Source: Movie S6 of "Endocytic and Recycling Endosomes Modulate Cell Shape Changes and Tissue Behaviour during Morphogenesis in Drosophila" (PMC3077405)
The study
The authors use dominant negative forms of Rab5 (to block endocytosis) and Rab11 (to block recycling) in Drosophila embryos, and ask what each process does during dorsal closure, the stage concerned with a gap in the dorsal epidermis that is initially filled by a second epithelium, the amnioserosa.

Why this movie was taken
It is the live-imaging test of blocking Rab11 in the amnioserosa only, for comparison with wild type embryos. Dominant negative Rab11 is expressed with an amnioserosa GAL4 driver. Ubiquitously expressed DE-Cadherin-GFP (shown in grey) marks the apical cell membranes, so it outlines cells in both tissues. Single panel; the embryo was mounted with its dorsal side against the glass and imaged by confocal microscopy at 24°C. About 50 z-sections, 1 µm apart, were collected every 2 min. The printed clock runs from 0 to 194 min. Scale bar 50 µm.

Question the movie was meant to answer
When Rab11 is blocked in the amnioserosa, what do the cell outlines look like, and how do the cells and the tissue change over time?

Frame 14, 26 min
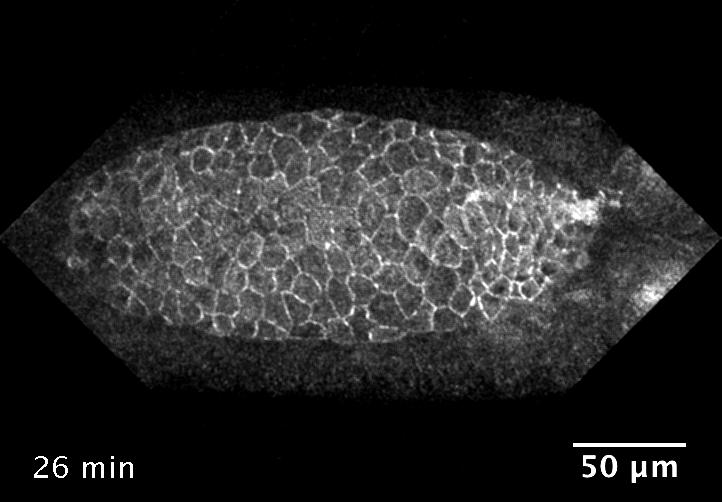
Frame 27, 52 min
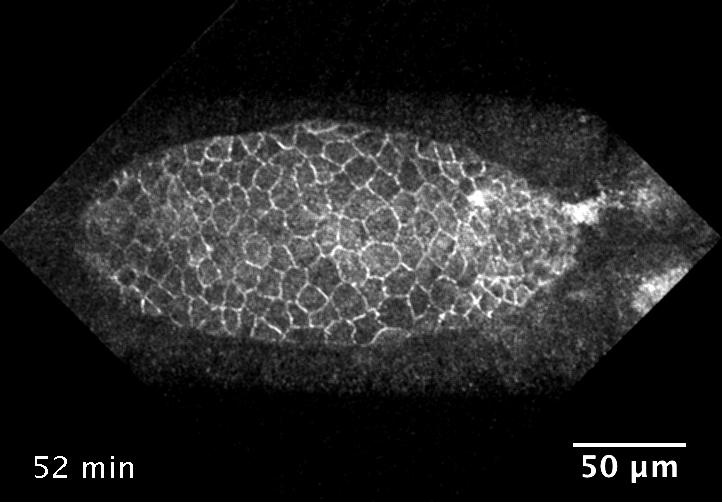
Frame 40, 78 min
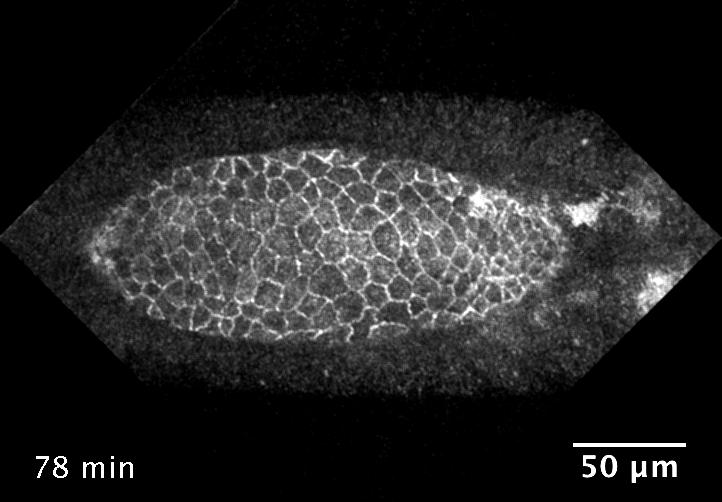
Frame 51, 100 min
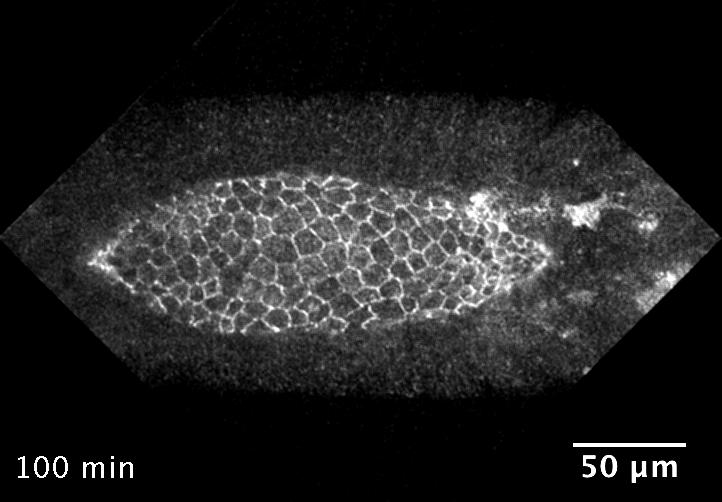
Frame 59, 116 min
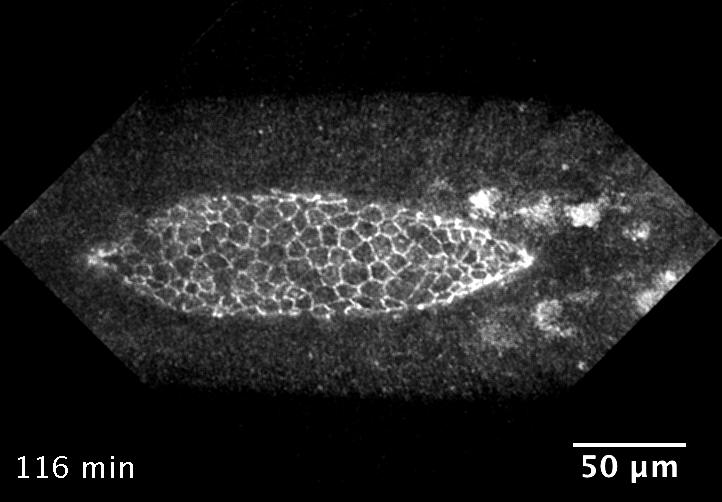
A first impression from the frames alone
The amnioserosa starts narrower with smaller apices, yet still contracts to a slit. Seen: at about 215 µm length the sheet is about 98 µm wide with typical apices near 120 µm², and it then shrinks without tearing. The earlier notes give about 122 µm and 160 µm² for the control at that length, and similar apices once widths match. Inference: recycling may be needed for cells to enlarge or keep apical membrane before contraction, while removing membrane can proceed without full Rab11 function. A precocious start of contraction would give the same picture.

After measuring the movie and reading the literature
Narrower amnioserosa without Rab11: already plotted by authors
In the one film of an embryo with recycling blocked only in the tissue covering its back, that tissue starts about a fifth narrower with smaller, rounder cells than in the one control film and still closes, but the authors already plot this, and the part of the embryo in view is narrower by about the same factor.

Blocking Rab11 in the amnioserosa alone leaves, in the one embryo filmed, a sheet that starts narrow and closes to a slit. On a common scale the S6 sheet stays near 102 µm wide for about 50 minutes and then falls to 15 µm; the one dorsal control, S1, starts near 125 µm. At frame 27, 43 of 50 central S6 cells are smaller than the control median (mean 125 against 167 µm2), and 54 of 62 with a stricter splitting of cells. Cells are also less stretched dorso-ventrally (1.18 against 1.54). The observation stands for this pair.

Several measurements go against a stronger claim. S6 is dim, and before frame 27 its cell areas swing from about 103-117 to 150-160 µm2 with segmentation threshold, so smaller apices at the very start are not secure. At matched sheet width the two embryos have equal cell areas at one threshold and different areas at the other. Most importantly, the visible band of embryo is 133-138 µm in S6 and at least 166 µm in S1, so the sheet fills about three quarters of it in both, and cell area scaled to the band shows no deficit. The double-DN movie S8 is narrow in an equally narrow band. Size, flattening, roll or imaging depth could therefore supply much of the difference; foreshortening across the embryo could even round the cells. True embryo width is not available, so this is untested.

The finding is already in the source paper. Figure 3C' plots this movie's width and its legend calls the amnioserosa narrower because of cell shape defects. Figures 4, 5 and 7 and the text report straight outlines, low elongation, low membrane content, small area classes and completed closure, and conclude that Rab11 is required to increase the apical surface. The first reader's inference is essentially the authors' model.

That model is not secured by these data. Bars read by eye from Figure 5F give means of about 114 and 112 µm2, one of two Rab11DN maps in Figure S5 looks as wide as wild type, and amnioserosa cells expand when both tissues express Rab11DN. The authors' greater uniformity of cell area is not visible in this movie.

Early contraction is not favoured, since a plateau precedes narrowing and the 90-to-50% fall is slower (54 against 42 min), but it is not excluded without a stage marker. Mechanism, including removal of membrane without recycling, is untested. A decisive test would measure true embryo width, cell number and total apical area in several staged embryos of each genotype from germ-band retraction onward.

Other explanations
(a) Geometry alone (narrower, rolled, less flattened or more shallowly imaged embryo): predicts equal sheet/band ratio (found) and even the lower DV/AP; does not readily predict the straight outlines. About 0.25. Band width may reflect z-range, so it is only a proxy. (b) Early contraction or later stage: S6 holds a width plateau for about 50 min before narrowing and the 90-to-50% fall is slower, 54 against 42 min, which speaks against it; but S6 reaches 90% sooner after its clock zero (72 against about 98 min), and wild-type cells at later stages are also rounder (1.26 at frame 70, high setting), which speaks for it. About 0.1. (c) Segmentation or contrast bias: real in S6 and biases cells small at the low threshold; near frame 27 the difference survives both thresholds. About 0.05 for the width and frame-27 result, larger for earlier frames. (d) Removal of membrane without full Rab11: compatible with closure, untested here; the DN may leave activity, and the authors report slower constriction and zippering.

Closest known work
PMC3077405 (source, opened): same embryo, same measurement, same inference; nothing in the finding is left as new. Only the caveats (visible-band normalisation, near-equal Fig 5F means) are mine. PMC6291457 (opened, keyword passages): nearest independent work, Rab5DN and junction straightness during amnioserosa contraction, citing the source; blocks endocytosis, and the passages returned contain no Rab11 experiment. PMC2763285 (opened, keyword passages): reduced Rab11 disrupts ectodermal junctions; DE-cadherin trafficking in amnioserosa; no sheet width or apex size under Rab11DN in the passages read. PMC3920512 (abstract only, not opened): Rab11 and integrin-based cell shape, different readout.

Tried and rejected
Intensity threshold outline (captured bright debris; replaced by ridge map on clean columns). Single-frame watershed (over-split S6; replaced by averaged frames at two thresholds). Band width in the Rab5DN folder (background offset; not used). Widths from Fig S5 (no scale bar; by eye only). My earlier statement that Rab11DN cells are more uniform: dropped, the movie CVs do not show it. My earlier statement that roundness is independent of embryo geometry: dropped, one-axis foreshortening could produce it.

